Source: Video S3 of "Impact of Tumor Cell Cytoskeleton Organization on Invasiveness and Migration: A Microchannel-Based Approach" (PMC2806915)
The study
The authors built a transparent PDMS chip on glass in which narrow, fibronectin-coated channels connect two 150 µm high, open reservoirs. They seed human pancreatic cancer cells (Panc-1) in front of the channels and film how they behave on the flat surface and at confined spaces, with or without the lipid SPC, which alters the keratin network.

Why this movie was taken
It is an example of live fluorescence imaging in the chip. The Panc-1 cells carry fluorescently labelled keratin 8 and 18 (the stable line is K8-eCFP/K18-eYFP), shown in greyscale; which fluorophore is displayed is not stated. No nuclear or membrane marker is mentioned. Channel dimensions are 15 × 11 × 150 µm (width × height × length). Single panel, opening with a text card; printed clock in h:min, total 16 h, played at 4300× real time. The frame interval is not stated for this movie. A scale bar is drawn, but its length is not given. SPC treatment is not stated.

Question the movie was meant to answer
How do Panc-1 cells behave at and inside a channel of this width, and how do cell shape and the labelled keratin look over time?

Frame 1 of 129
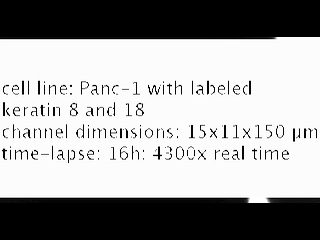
Panc-1 cells are pancreatic ductal carcinoma cells that keep an epithelial keratin skeleton while being able to migrate singly. Keratins 8 and 18 pair as obligate heteropolymers and bundle into a flexible network that typically cages the nucleus and spreads toward the periphery, where it can anchor at desmosomes. In crawling cells generally, actin polymerisation pushes the front forward, integrins grip fibronectin, and actomyosin contraction pulls in the rear, while keratin supplies much of the resistance to large deformation. In other work on these cells, SPC drives keratin phosphorylation and collapse of the network around the nucleus, leaving the cells softer and more motile; whether SPC is present here is not stated.

The chip asks whether a cell will leave an open surface for a fibronectin-coated channel 15 µm wide and 11 µm high. A cell of this type would probably have to elongate to fit, with its nucleus and surrounding keratin likely the bulkiest parts to accommodate. Tagged keratin will report how that network is rearranged, but cell edges poor in keratin may go unseen.

The cells' starting state is still unknown: this frame is only the title card, naming the line, label, channel size and 16 h duration, so it shows neither cell position nor keratin organisation.

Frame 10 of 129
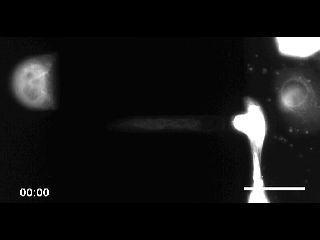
At the start of the recording (clock 00:00), one Panc-1 cell already occupies the channel, so its entry was not filmed. It has stretched into a rod roughly 90 µm long, judged against the 150 µm channel, and nearly fills the width. Its weak keratin runs mostly lengthwise and tapers toward the far reservoir. The keratin-poor oval at its other end is probably the nucleus, which would place it at the rear if the taper is the leading end, but one frame cannot give direction.

Behind it, a far brighter cell straddles the mouth, pushing a blunt lobe inside while a bundled keratin extension runs along the wall outside. It may be probing both paths. Its saturated signal hides the network there; the difference in brightness probably reflects reporter expression and cell thickness.

In the near reservoir, a spread cell has a keratin ring around its probable nucleus. In the far one, a cell lies flattened against the wall, showing that the wall constrains its shape.

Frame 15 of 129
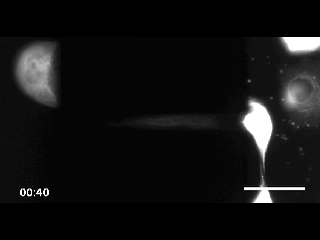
The channel cell is probably starting toward the near reservoir; because its entry was not filmed, this could be a return or the end of a crossing. Over 40 minutes its keratin-rich body has shifted roughly 10–15 µm that way, while the opposite tip has stayed put and thinned into a tail. This weakens my earlier suggestion that the taper leads: it looks more like an adherent rear, with the keratin-poor zone at the front. Its filaments still run lengthwise, consistent with confinement and stretch.

The bright cell at the mouth withdraws, its blunt lobe sharpening to a point as it retreats about 8 µm over the same period. An approaching neighbour could trigger this by contact repulsion, but its own contractility could too. Its extension along the wall thins to a few keratin strands leading to a second bright mass, so it may bridge two cells rather than probe a path. Tension or late division could explain that thinning.

In the far reservoir, the cell lengthens along the wall instead of entering.

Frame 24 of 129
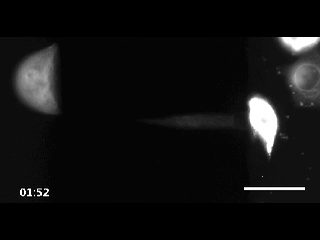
The channel cell is now clearly migrating toward the near reservoir, with the tapered end as its rear. Its tail held until about 01:00, then let go and shortened roughly 20–25 µm by 01:52, while the keratin-rich body advanced about 13 µm. The cell has therefore become shorter, as expected if contraction outpaces rear adhesion. Keratin stays lengthwise and ends bluntly behind a keratin-poor front that reaches the mouth; that zone could be nucleus or lamella.

The bright cell lost its link to the second mass, which left view around 01:10. The thread dwindled and its stump drew in over some 40 minutes, too slow for a simple elastic snap and more like active tail retraction. The cell's lobe has withdrawn from the mouth, probably opening an exit.

The spread neighbour moves about 12 µm away, its perinuclear keratin ring intact. The far cell slides along the wall until its corner reaches roughly the channel opening, without entering.

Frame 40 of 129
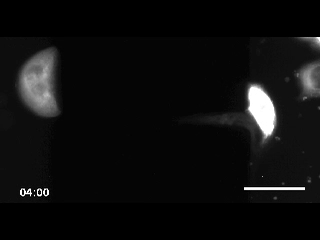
The channel cell is now leaving the channel, probably nucleus first, and turning along the reservoir wall past the bright cell, which still partly blocks the mouth, so my earlier idea of a cleared exit was too simple. Its keratin-poor front starts to bend round the corner by about 02:16; the denser keratin behind it reaches the opening by about 02:32 and then fans out faintly as lateral confinement ends. From about 03:20–03:40 part of a dark oval shows just outside the mouth, still ahead of the dense keratin. The keratin-poor zone has kept that leading place throughout, which favours nucleus over lamella, though the bright cell's glare hides part of it. The tail draws in 30–35 µm, mostly after 02:32, so the rear is following.

The bright cell shifts roughly 8 µm along the wall in the opposite direction. Its trailing point shortens and splits into thin strands, probably retraction fibres, and its flank straightens beside the emerging cell. Mutual pushing or contact guidance could explain this.

The spread neighbour keeps moving away, its perinuclear keratin thickening toward the channel side. The far cell stays on its wall without entering; keratin-poor ovals now stand out, perhaps nuclear lobes or vacuoles.

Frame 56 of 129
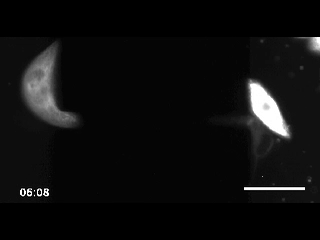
The far-reservoir cell is now invading the channel. After hours along the wall, it begins to bend a lobe into the opening around 05:04–05:28 and reaches roughly 15 µm inside by 06:08, advancing fastest before 05:44. Keratin fills this blunt lobe, so it is no longer a keratin-poor lamella, while the dark ovals stay in the reservoir. The opposite end lengthens along the wall, perhaps anchoring the cell as actin drives the lobe forward.

The original channel cell has brought its probable nucleus out: by about 04:32–05:04 a keratin loop can be seen enclosing a nucleus-sized dark oval beside the mouth, with a thin process running ahead of it along the wall. This fits a nucleus that led the keratin-rich body out. Its faint tail has shortened but lingers inside, and keratin has concentrated at the corner, possibly where the cell bends.

The bright cell becomes a spindle, one tip swinging off the wall; its growing dim centre could be the nucleus as it flattens, though saturation limits this. The spread neighbour has left view.

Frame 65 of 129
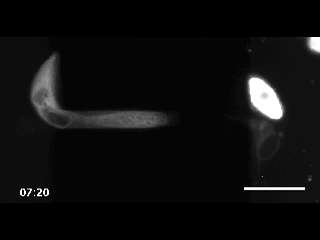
The far-reservoir cell has committed to the channel. Its front gains roughly 70 µm in 72 minutes, starting slowly, peaking near 1.5 µm/min between about 06:32 and 07:04, then slowing. The tip along the reservoir wall holds until about 07:04 and then draws in by about 9 µm, so the cell first stretches against an anchored rear and only later pulls it forward, as expected from actin-driven protrusion followed by contraction.

Keratin fills the advancing body, speckled during the fast phase and more clearly lengthwise by 07:20. The speckles could be assembling particles or a loose mesh not yet drawn out by tension. A keratin-rimmed oval reaches the mouth, elongated around the bend, while another remains behind. These could be two nuclei, nuclear lobes or a nucleus and vacuole.

The original channel cell pulls in another 10–15 µm of tail, keeping its keratin loop. The bright cell shortens from about 53 to 39 µm as its free tip retracts and blunts; its dim centre no longer grows, weakening the case for progressive flattening.

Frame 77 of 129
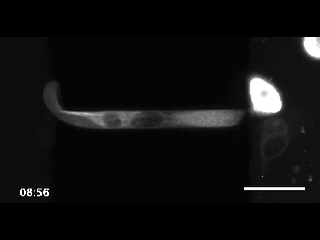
The far-reservoir cell has brought its bulkiest contents through the entrance and nearly spans the channel. Its front pauses until about 07:36, then gains some 50 µm at roughly 0.6–0.9 µm/min, slowing just short of the near-reservoir mouth, where the bright cell sits. The rear arm draws in steadily by about 22 µm, its tip blunting, so rear retraction now accompanies protrusion.

The leading oval lengthens only modestly, from roughly 20–23 µm at the bend to 25–27 µm inside, and the second follows it around by about 08:08. One or two much smaller keratin rings ride between them. The ovals' size, fixed order and rims fit two nuclei or lobes, but the small rings look like vesicles or vacuoles, so a large vacuole remains possible. Behind them, keratin leaves the outer side of the bend and gathers into a bundle hugging the inner corner. That is the shortest path, so the network is probably under tension, sliding within cytoplasm that lags behind. At the front, a dense keratin patch disperses into a finely granular mesh.

The original channel cell has freed its tail by about 08:00, keeping its keratin loop. The bright cell becomes broader and shorter.

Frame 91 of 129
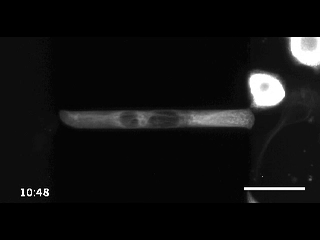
The invading cell is now wholly inside the channel, but its front has almost stalled at the near mouth. Over 112 minutes the front gains only about 8–10 µm, most of it before 09:52, and ends as a rounded cap bulging just past the opening. The rear draws in its remaining arm, clearing the bend by about 10:32, so the cell shortens. The ovals advance about 13 µm, mostly before 09:36, then nearly stop. Contraction is thus outpacing protrusion. The adjacent bright cell, which extends a small process to the cap from about 10:24, may inhibit the front, or adhesion may be weaker at the exit.

Keratin at the front opens into a coarser mesh, with lengthwise strands behind it. The inner-corner bundle turns wavy by about 09:36–09:52 and then fades, suggesting slack as the rear shortens rather than the sustained tension I proposed.

The original channel cell reverses its polarity to leave. The keratin-dense end that trailed out of the channel now leads past the bright cell, a faint lamella-like zone ahead of it; the nucleus-like loop, elongating as it is pulled along, follows for some 40 µm; and the process that had led along the wall becomes a long keratin tail. The bright cell shifts about 5 µm along the wall and broadens.

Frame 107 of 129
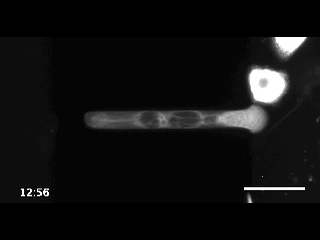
The invading cell starts to emerge, though so far it bulges out of the channel instead of spreading. Its front gains only about 11 µm, nearly all by 12:16, while the end beyond the channel's sides widens from about 14 to 21 µm and rounds up. The rear advances about 19 µm, roughly three-quarters of it before 11:52, and the ovals about 16 µm. The cell thus shortens from the rear, and contraction is probably squeezing cytoplasm into the unconfined tip. No flat lamella is visible, although a keratin-poor one could be missed.

Keratin ahead of the ovals compacts from about 51 to 41 µm in length and becomes a dense, fine-grained mass filling the bulb. Its summed signal rises only about 5% while it brightens locally by some 40%, so existing keratin is being gathered rather than much new keratin made; greater thickness in the tall reservoir may add to the local brightness. Lengthwise strands persist around and across the ovals.

The bright cell's corner blunts against the bulb but the cell barely moves, so it is not a complete block. A second bright cell approaches it from the reservoir. The original channel cell crawls away, its slackly curved tail drawn straight, thin and partly retracted.

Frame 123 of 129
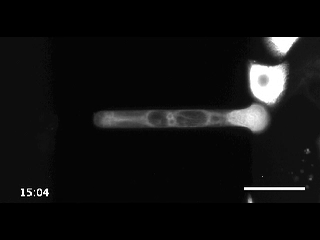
The invading cell remains plugged in the exit while its contents press up behind. Over 128 minutes its rear advances about 7 µm, mostly after 13:36, and the keratin-rimmed ovals about 6 µm, but its front gains only about 2 µm and the bulb hardly widens. This again fits rear contraction outpacing protrusion, probably because the tip has not gained enough traction outside; no spread lamella is detectable with this marker.

The keratin plug shortens from about 41 to 35 µm and brightens locally by some 20%, with only about 5% more summed signal, so the network is probably being compacted, though a thicker bulb would also look brighter. The ovals keep their shape, order and crossing strands, so the cage moves as a unit. In the gap between it and the plug, a smaller keratin-outlined space, roughly 6 µm across, becomes distinct; it could be a vacuole or a pore in the stretched mesh.

The bright cell's side facing away from the bulb becomes concave between two corners from about 14:00, facing a second bright cell that has come close. This is probably a contractile arc between adhesions, while the end by the bulb tapers. Its round dim centre, probably the nucleus, stays in place but widens and darkens as the cell's bright area grows about 12%, consistent with flattening. The original channel cell's tail fades from view by about 13:36.

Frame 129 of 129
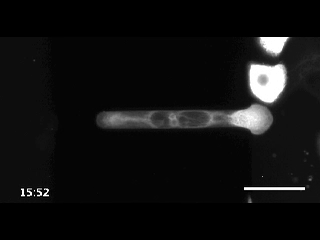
The invading cell now moves as one unit, though only by about 2 µm in 48 minutes. Its rear, keratin-rimmed ovals and front advance almost equally, the front and rear largely in the final 8–16 minutes, while the bright neighbour's nucleus-like centre shows no matching shift, which argues against drift. Rear retraction no longer clearly outpaces the front, so the tip has probably gained some traction, or pressure from behind is pushing it out.

The bulb becomes slightly angular, and a thinner keratin zone appears ahead of its dense mass by 15:44–15:52. Cytoplasm may be extending ahead of the compacted network, an early sign of spreading, but no flat lamella is visible. The cage keeps its shape and crossing strands.

The bright cell's corners and its end beside the bulb draw back slightly, while the second bright cell, further along in the near reservoir, moves about 8 µm toward the channel wall.

At the end of filming, the invader has crossed most of the channel, but its ovals remain confined; complete exit is not shown.

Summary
Panc-1 cells crawl by extending a front, gripping fibronectin and contracting the rear, while keratin 8/18 forms a deformable cage around bulky contents. One cell already in the channel at 00:00 moved to the near reservoir, its keratin-poor, probably nuclear zone leading. Its keratin reached the mouth by about 02:30; the cell turned along the wall, freed its tail by about 08:00, then reversed its polarity and crawled away with its keratin-dense former rear in front. A far-reservoir cell spent five hours along its wall, then bent a lobe into the opening (05:04–05:28). Its front advanced at up to about 1.5 µm/min (06:32–07:04), and its keratin-rimmed ovals followed around the bend by about 08:08. The cell was wholly inside by 10:32, but its front slowed at the near mouth, beside a bright neighbour. From there its rear mostly outran its front, shortening it from roughly 150 µm (10:48) to 138 µm (15:52), while keratin compacted into a bulb outside. This probably reflects contraction against poor traction at the exit. Its ovals remained confined at the end.

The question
The movie answers this partly. It clearly shows that Panc-1 cells can enter, traverse and leave a 15 µm channel, although no single cell does all three on film: one exits (frames 15–77), while another enters and crosses (frames 56–91) but only bulges out (frames 107–129). Whether the first cell had turned round or was finishing a crossing is unknown, since its entry was not filmed. Cells change from curved against a wall to rods filling the channel width, with keratin often lengthwise, sometimes granular, and caging the ovals. Frames 65, 91 and 129 show this best. The movie cannot show how common each behaviour is, whether SPC matters, or whether keratin drives or merely follows shape change. Keratin-poor lamellae and nuclei are unmarked, and the bright cells' networks are saturated.

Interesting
1. The invader carries two keratin-rimmed ovals in fixed order, with much smaller rings between them and, later, a small keratin-outlined space ahead. The leading oval lengthened only from roughly 20–23 to 25–27 µm on entry. The ovals could be two nuclei, one lobed nucleus, or a nucleus and vacuole. I am confident they travel caged, but unsure of their identity. A live DNA dye plus a lamin marker would decide.

2. Keratin ahead of the ovals compacts from about 51 to 35 µm as the front stalls (10:48–15:04), while its summed signal rises only about 10%. That favours gathering of existing keratin over new synthesis. Rear contraction may press the network into a poorly adherent tip, or the bright neighbour may inhibit spreading; the cause is not clear. Z-stacks, local photobleaching, myosin inhibition and removing the neighbour would separate thickness, assembly, contraction and contact effects.

3. A keratin bundle hugs the entrance's inner corner, turns wavy by about 09:36–09:52 and fades. It may carry tension during entry, then slacken as the rear shortens. I am moderately sure of slackening, less of load-bearing. Laser-cutting it should cause recoil while taut, but little once wavy.

